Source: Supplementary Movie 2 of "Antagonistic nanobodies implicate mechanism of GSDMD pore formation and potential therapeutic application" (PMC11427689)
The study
GSDMD is a pore-forming protein. Caspase-1, activated by inflammasomes, cuts it and frees its N-terminal part. The authors raised nanobodies against human GSDMD and use them to study where this fragment goes and how pores form in living human cells.

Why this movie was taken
It shows the control situation, without a GSDMD-binding nanobody. PMA-differentiated human THP-1 macrophages express GSDMD with mNeonGreen inserted before the caspase-1 cleavage site (green; the label marks both uncut GSDMD and its N-terminal fragment) and a control nanobody against an influenza protein (VHH NP-1, not fluorescent). CellMask Orange, a plasma membrane stain applied before stimulation, is red. Cells were treated with the bacterial needle protein MxiH, delivered into the cytosol to activate the NLRC4 inflammasome. Live confocal microscopy, one image every 3 min. Panels, judging by colour: green, red, merge. The printed clock is time after treatment (h:min), 00:15 to 01:27. Scale bar 5 µm.

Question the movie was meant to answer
How do the amount and location of the green GSDMD signal, relative to the membrane stain, and the shape of the cell change over time after stimulation, if at all?

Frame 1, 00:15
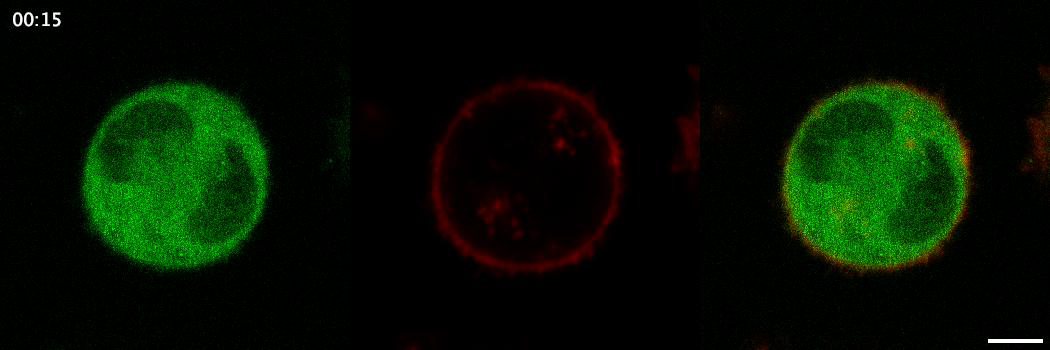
This human macrophage keeps gasdermin D (GSDMD) as a soluble, autoinhibited protein: its C-terminal part masks the pore-forming N-terminal part. MxiH needle protein in the cytosol is sensed through NAIP, which assembles NLRC4 and activates caspase-1. From other work, caspase-1 then cuts GSDMD, and the freed N-terminal fragments bind acidic lipids on the inner face of the plasma membrane, oligomerise and open pores. Ions and water flow through, IL-1β escapes, and the cell may swell and lyse. Because mNeonGreen stays on the N-terminal fragment, its position, rather than its mere presence, should report activation. The control nanobody should leave this pathway free to run.

At 15 min, GSDMD still looks like the uncut, cytosolic pool. It fills the cytoplasm fairly evenly, with no enrichment where CellMask marks the plasma membrane. It is depleted from two large areas, probably lobes of one nucleus or two nuclei, as expected for a fusion of roughly 80 kDa, too large to enter nuclei easily by diffusion. The membrane forms an unbroken, nearly circular outline without large blebs, and the cell retains its cytosolic protein. Internal CellMask spots are probably endocytosed membrane. Some cleavage could already have begun below detection, but nothing here shows pore formation.

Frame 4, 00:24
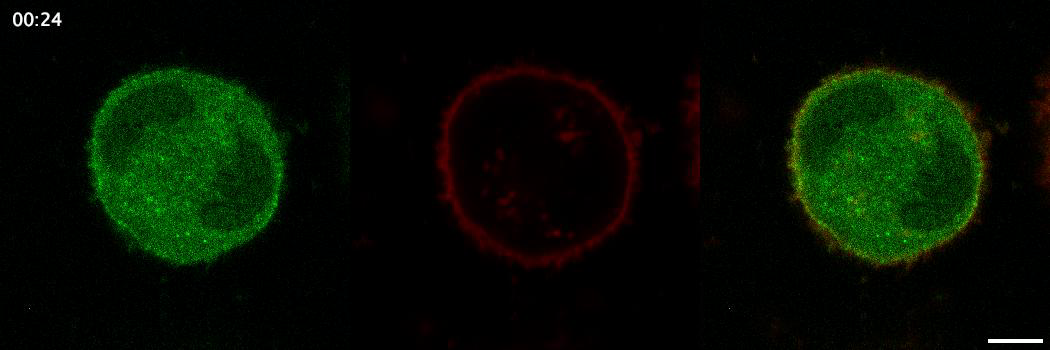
Caspase-1 has probably begun cutting GSDMD, and some freed N-terminal fragment may be reaching the plasma membrane. By 21 min the cell edge is rougher, and by 24 min GSDMD reaches right up to the CellMask line as a thin, uneven rim. The rim is modest: it stands out mainly where the cytoplasm is thin beside the nuclear areas and because the cytosol dims. Elsewhere the edge only matches the cytosol next to it, so this is not a strong build-up of protein at the membrane.

The cytosolic pool drops by about a quarter between 21 and 24 min, after falling only about 3% per frame before. That jump is too abrupt for steady bleaching. First leakage, redistribution or a slight focus shift could explain it.

A GSDMD focus about 1 µm across appears near the cell edge at 21 min and is gone from this plane at 24 min. It could be GSDMD gathered at an inflammasome, where caspase-1 would be concentrated, but without an inflammasome marker that is a guess. Small puncta then dot the cytoplasm, perhaps fragments on internal membranes or aggregates.

The profile widens by only a few percent, consistent with slight early swelling. The membrane stays continuous and much GSDMD remains inside, so the cell has not visibly lysed.

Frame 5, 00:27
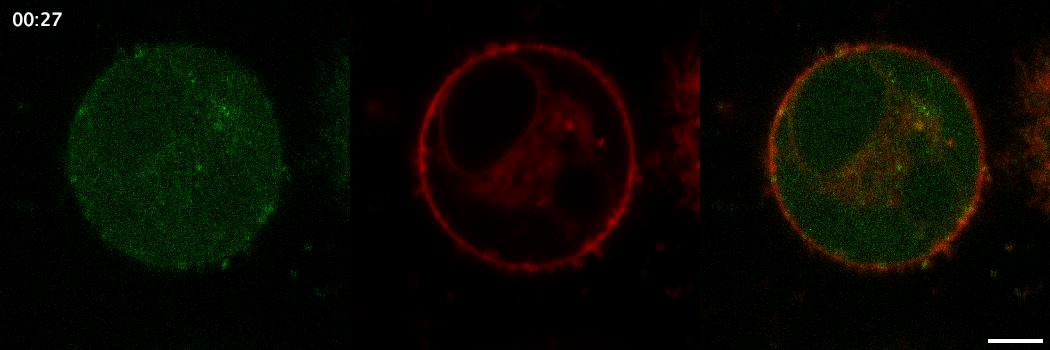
The macrophage has now gone through the abrupt, permeabilising step of pyroptosis. Within 3 min its diameter grows by about 15% and its outline becomes rounder and smoother, as expected if ions and water enter through GSDMD pores and surface folds are pulled out.

CellMask now outlines a large, rounded nucleus and a surrounding membrane network, probably ER. A smaller CellMask-free disc near the opposite edge is probably the second nucleus or lobe, so both crescent-shaped areas seen earlier seem to have rounded up. In mouse macrophages the nucleus rounds as the plasma membrane loses integrity (PMC6294780). CellMask most likely entered through a breached plasma membrane, since endocytosis had delivered only spots.

Diffuse GSDMD falls by nearly 60%, whereas swelling alone would dilute it by about a third, so soluble protein has probably leaked out. The drop is far too fast for bleaching, though refocusing could add to it. In other macrophages proteins of all sizes leave early in pyroptosis while organelles stay (PMC10611922), and release of large proteins depends on NINJ1 (PMC9754625). No gap appears in this plane. GSDMD's nuclear exclusion is nearly lost, through cytosolic depletion, a leaky nuclear envelope, or both. The plasma membrane does not capture the lost protein: its own GSDMD signal falls too, leaving only small patches there and internal puncta, probably membrane-bound or aggregated N-terminal fragments.

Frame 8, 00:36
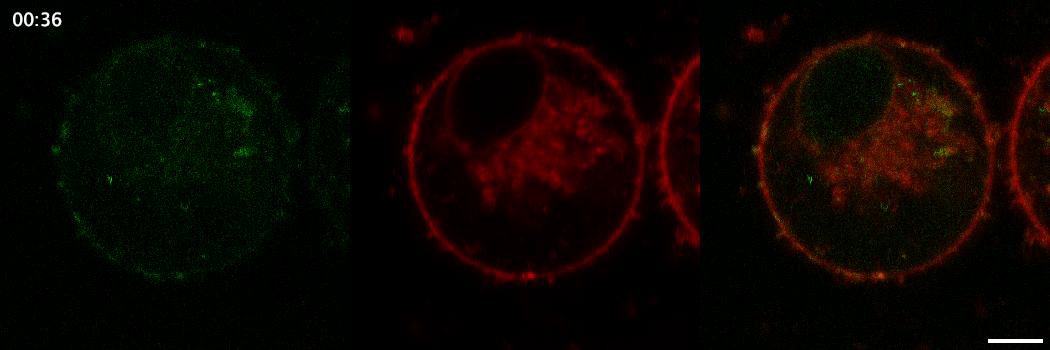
The macrophage is now draining into a swollen, membrane-bound ghost. More than half of the remaining diffuse GSDMD in the cell periphery disappears by 30 min and about three-quarters by 36 min, as expected when soluble protein empties through a permeabilised membrane. The nucleus drains more slowly and ends slightly brighter than the cleared periphery, which suggests GSDMD had entered it, unless out-of-focus signal contributes.

Puncta persist along the plasma membrane, with irregular patches among CellMask-stained membranes beside the nucleus. These are probably N-terminal fragments bound to membranes or aggregated, though autofluorescence could add to the internal patches. The patches lie in the same sector as a cluster of endocytosed CellMask spots seen before swelling, so endolysosomes are one possible site.

Swelling also decelerates: the diameter grows about 5% by 30 min and about 3% more by 36 min, suggesting that osmotic gradients are nearly spent. The outline stays round and continuous, so any rupture is too small for, or outside, this plane.

CellMask keeps loading the internal membranes, consistent with persistent permeability. They remain gathered by the nucleus, leaving a cleared periphery. The nuclear profile shrinks by about 10%, through nuclear contraction or a focus shift.

The neighbour's ruffled edge becomes smooth and rounded between 27 and 30 min and moves closer, so it probably swelled by the same pathway.

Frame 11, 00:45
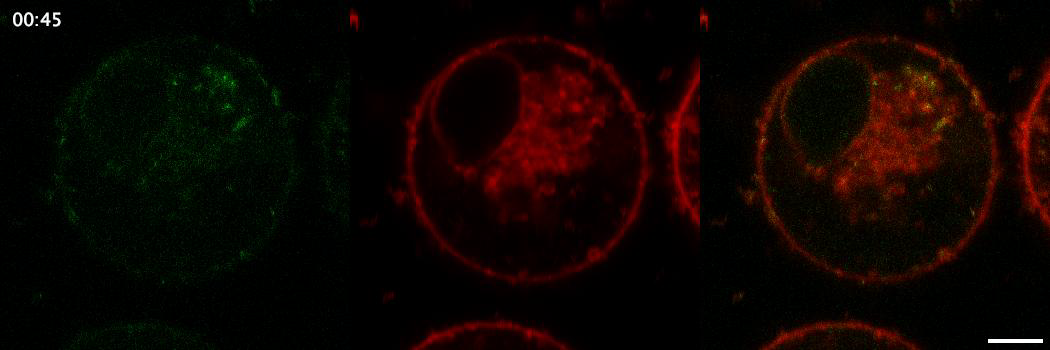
The macrophage is settling into a stable post-pyroptotic state rather than entering a new phase. Its diameter gains only about 1-2% in 9 min, so swelling has nearly stopped, as expected once few osmotic gradients remain. The plasma membrane still forms a continuous, round outline, so permeabilisation has not led to visible collapse.

Little diffuse GSDMD is left to lose. What remains is sparse membrane puncta and patches among the perinuclear membranes, which persist from frame to frame and look somewhat more distinct by 45 min. Such persistence fits membrane-bound or aggregated N-terminal fragments, though autofluorescence remains possible. No new rim builds up. The faint continuous signal that remains at the edge and over the perinuclear mass follows CellMask in nearly fixed proportion, so dye bleed-through may contribute; the puncta and patches exceed it.

CellMask brightens by about a third in the internal membranes while the plasma membrane does not, probably through continued dye redistribution. The nucleus narrows and shifts toward the cell edge, through contraction, rotation or a focus change.

A third cell's edge enters the field from 39 min and is smooth and rounded by 45 min; it may be swelling or drifting in. The first neighbour draws slightly away, perhaps as adhesion weakens.

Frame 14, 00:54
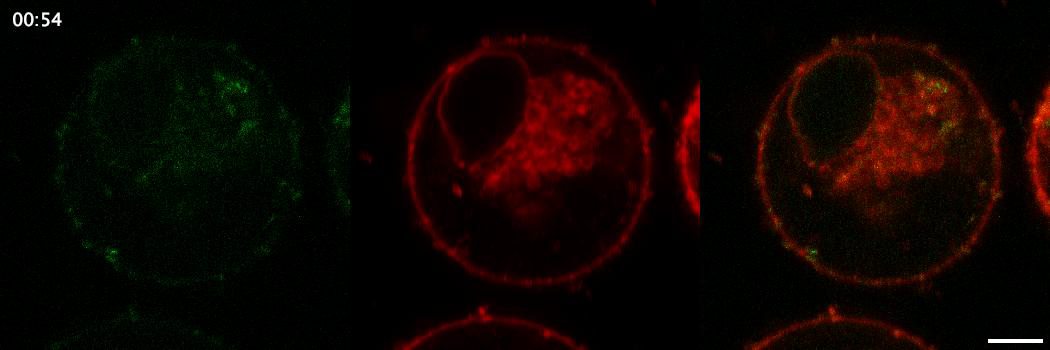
The macrophage stays in its post-pyroptotic plateau. Its diameter changes by only about 1%, within frame-to-frame variation, so water influx has essentially stopped. The plasma membrane remains a continuous, round outline. Small knobs come and go along it, perhaps remnant folds or attached vesicles, with no progressive blebbing.

GSDMD shows no new wave of recruitment. The two patches among the perinuclear membranes keep their shape and relative position for the whole 9 min. Freely diffusing protein would not do that, so they are probably aggregated or membrane-bound, unless they are autofluorescence. Rim puncta remain sparse and vary in position, perhaps because a slightly different membrane slice is sampled each time.

The nucleus holds its size, so the earlier narrowing has not continued. A CellMask-stained membrane clump appears in the cleared periphery at 48 min and fades by 54 min, most simply by drifting through the focal plane. This fits loose organelles in a cell with little remaining cytoplasmic organisation.

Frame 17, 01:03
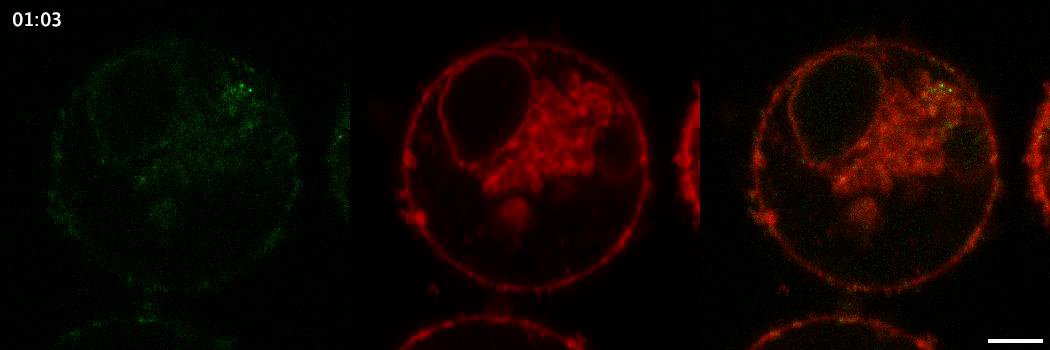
The macrophage remains a permeabilised, osmotically spent ghost. Its outline stays continuous and its diameter changes by about 1%, while GSDMD shows no sustained recruitment to the plasma membrane.

What moves is the loosely held interior. At 60 min the nucleus and perinuclear membranes shift sideways together, then return by 63 min. This looks like passive rocking of a connected mass, probably with little cytoskeletal anchorage left. The main GSDMD patch travels with these membranes, strengthening the case that its signal is attached to or trapped among them, though autofluorescent material would also travel with them.

From 60 min, a faintly outlined, round compartment appears between this mass and the cell edge. It lies in the same sector as the second GSDMD-poor area at 15 min and the CellMask-free disc at 27 min, so it is probably the second nucleus or lobe returning to the plane, although a swollen vacuole is possible. A CellMask-rich body in the cleared periphery sharpens by 63 min, probably the clump seen at 48 min drifting back into focus. Bright GSDMD-channel specks seen only at 60 min are probably a passing particle, not new pore assembly.

At 63 min a faint smear carrying both labels lies in the narrow gap to the third cell, perhaps shed membrane.

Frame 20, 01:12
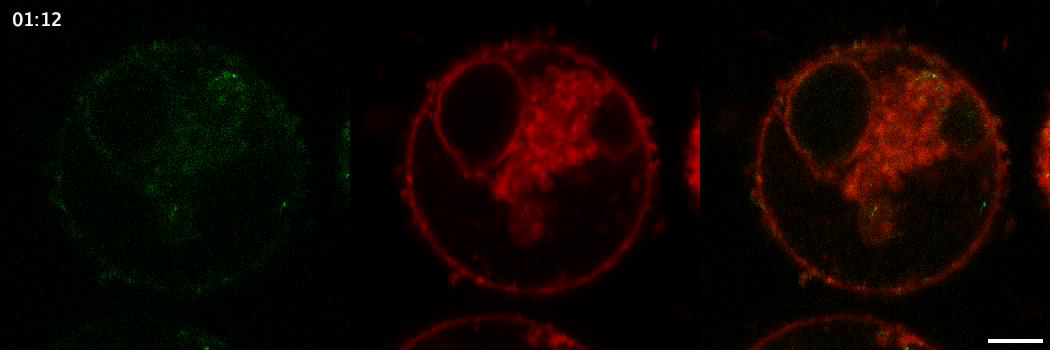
The macrophage remains in its pyroptotic end state. Its diameter changes by about 1%, the plasma membrane outline stays continuous, and GSDMD forms no lasting new rim, so neither swelling nor recruitment has resumed.

The visible change is at the border with the third cell. That cell's facing membrane shows thick, CellMask-rich patches at 66-69 min, smaller by 72 min. A pale round body with some GSDMD signal sits in the gap at 66 min, and at 69 min the main macrophage carries a thickening positive for both labels opposite the patches. These could be membrane folds or shed vesicles drifting through the plane; nothing shows transfer or fusion between the cells. Loose CellMask fragments outside the cell are not new, having come and gone since about the time of swelling.

The main GSDMD patch stays with the same perinuclear membranes as they shift slightly, again suggesting bound or trapped material. Two streak-like GSDMD-channel specks inside the cell at 72 min appear in only that frame, so they are more likely mobile particles than new pores.

The round compartment near the cell edge persists and sharpens. Its faint GSDMD-channel signal and dark CellMask interior resemble the nucleus, further favouring a second nucleus or lobe. The CellMask-rich body in the cleared periphery shows a paler centre, suggesting a vesicle or folded membrane, and meets the perinuclear mass in this plane by 72 min.

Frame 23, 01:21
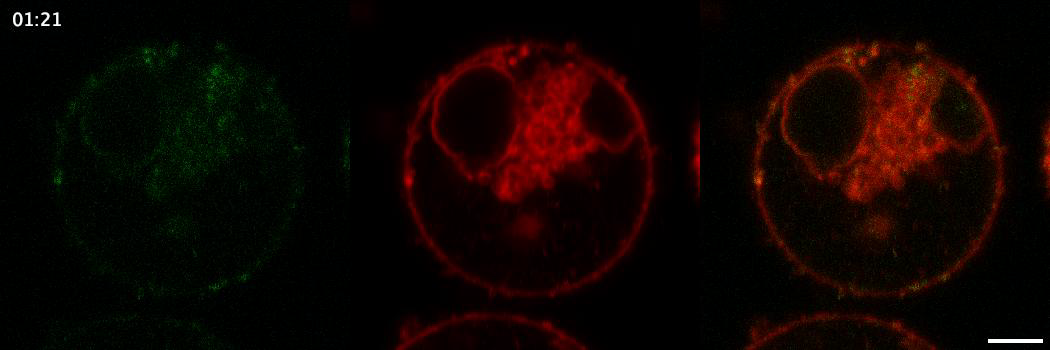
The macrophage remains in its pyroptotic end state: its diameter is essentially unchanged and the plasma membrane outline is still continuous. The total GSDMD signal at the cell edge stays nearly level, so clearer puncta at 81 min than at 78 min more likely reflect sampling of membrane-bound clusters than renewed recruitment.

One local change lasts. CellMask-rich bodies lie under the cell edge between the large nucleus and the perinuclear mass from 75 min, and by 81 min they form a compact group carrying GSDMD puncta. They could be organelles or vesicles coming loose from the mass, or membrane folds entering the plane; repair or shedding cannot be read from this.

The compartment near the opposite edge now has a distinct CellMask-stained boundary, resembling the envelope of the large nucleus, around a dark interior with faint GSDMD-channel signal. This strengthens the second nucleus or lobe reading, consistent with the two GSDMD-poor areas at 15 min, although no DNA marker excludes a vacuole.

The membrane body in the cleared periphery vanishes at 75 min, returns at 78 min and is blurred by 81 min, so it is probably bobbing through the focal plane, loosely tethered or free. The main GSDMD patch becomes weaker and more diffuse but stays with the same membranes, through slight refocusing or slow dispersal. The streak-like specks do not persist, supporting transient particles. Patches on the third cell's facing membrane are still clear at 75 min and thin out by 81 min.

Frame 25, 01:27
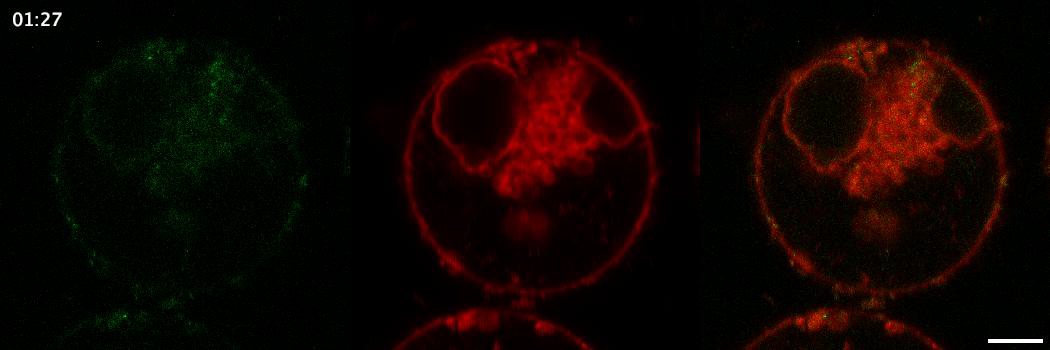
The macrophage ends the movie as a permeabilised but still membrane-bound ghost. Its diameter changes by less than 1%, its outline remains continuous, and both nuclear profiles nearly hold their size, so no second swelling or visible collapse follows. The large nuclear profile is about a fifth smaller than when CellMask first outlined it at 27 min, through slow contraction or a changed section.

The total GSDMD signal at the rim changes by less than 5%; only the positions of individual puncta vary, again more like changing sampling of bound clusters than new recruitment. The perinuclear GSDMD patch remains as a few spots on the same membranes and does not regain its strength of 72 min, so slow dispersal and a changed plane both remain possible. The group of CellMask-rich bodies beside the large nucleus persists to the end and still carries GSDMD signal.

At 87 min the third cell's facing membrane again carries thick, CellMask-rich patches with some GSDMD signal, much as at 66-75 min, and a small fragment positive for both occupies the narrow gap. This recurring material could be shed membrane trapped between the cells, or membrane folds entering the plane. CellMask-stained fragments elsewhere outside the cell at 84 min make drifting debris plausible. None of this establishes vesicle release or fusion between the cells.

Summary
MxiH activates NLRC4 and caspase-1, which is known to cut gasdermin D (GSDMD) and free its pore-forming N-terminal part. At 15 min, the macrophage holds GSDMD throughout its cytosol, largely outside its nuclei, with CellMask mostly at the plasma membrane. By 24 min, the cytosolic pool has dropped by about a quarter in one frame and a thin, uneven GSDMD rim is visible, probably reflecting early cleavage and permeabilisation. Between 24 and 27 min, the cell widens by about 15%, becomes smoother, loses nearly 60% of its diffuse GSDMD, rounds its nuclei and lets CellMask label internal membranes, as expected of a breached plasma membrane. Swelling and loss slow by about 36 min. From about 45 min, the cell is a round, drained ghost, roughly 30% wider than at the start (a little over twice the volume, if spherical). Its nuclei and perinuclear membranes remain, with sparse GSDMD puncta at the rim and inside. Little but passive internal movement and recurring membrane fragments at its borders follow until 87 min, so the main transition takes minutes.

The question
The movie answers this largely. Cell shape is clear: a slightly rough cell at 21–24 min swells into a smooth, round ghost, mostly by 36 min (compare 15, 27 and 54 min). GSDMD falls steeply, first in the cytosol, and does not accumulate in the plasma membrane: the rim at 24 min is modest, rim signal falls with the cell at 27 min, then stays low and level as scattered puncta. Bleaching cannot explain the drop, because before swelling this cell dims by only about 3% per frame, and a companion control cell by about 2% until it too swells and drains. The study's legend describes the fragment as not accumulating in the membrane and as internalised. Internal patches fit that, but no patch is seen moving in from the membrane. The faint smooth rim and perinuclear signal also follow CellMask and may include dye bleed-through. The label cannot separate cut from uncut GSDMD, puncta are not proven pores, and without an unstimulated or nanobody-treated comparison cause is not established.

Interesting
1. One GSDMD focus near the cell edge at 21 min, absent at 18 min, precedes swelling and is gone from the plane by 24 min. It could be GSDMD recruited to an inflammasome. Low confidence; test with labelled NLRC4, ASC or caspase-1 in fast z-stacks.

2. A GSDMD patch sits among the perinuclear membranes from about 27–30 min and travels with them. It lies in the sector that held endocytosed CellMask spots before swelling, so endolysosomes are a candidate. N-terminal fragments could bind organelles, directly or after the cell permeabilises. I am fairly sure of the association, but not that it is active GSDMD rather than aggregates or autofluorescence. Test with organelle markers, a cleavage-resistant mutant and cells lacking mNeonGreen.

3. The macrophage loses most of its diffuse GSDMD, a fusion of roughly 80 kDa when uncut, while its outline stays continuous and its organelles stay inside. In other macrophages, soluble proteins of all sizes leave pyroptotic corpses that retain their organelles (PMC10611922), and large-protein release needs NINJ1 (PMC9754625). Small ruptures could therefore release protein without collapse. Fairly high confidence in leakage, low in mechanism. Test with NINJ1 knockout or glycine, LDH release and graded-size dextrans.

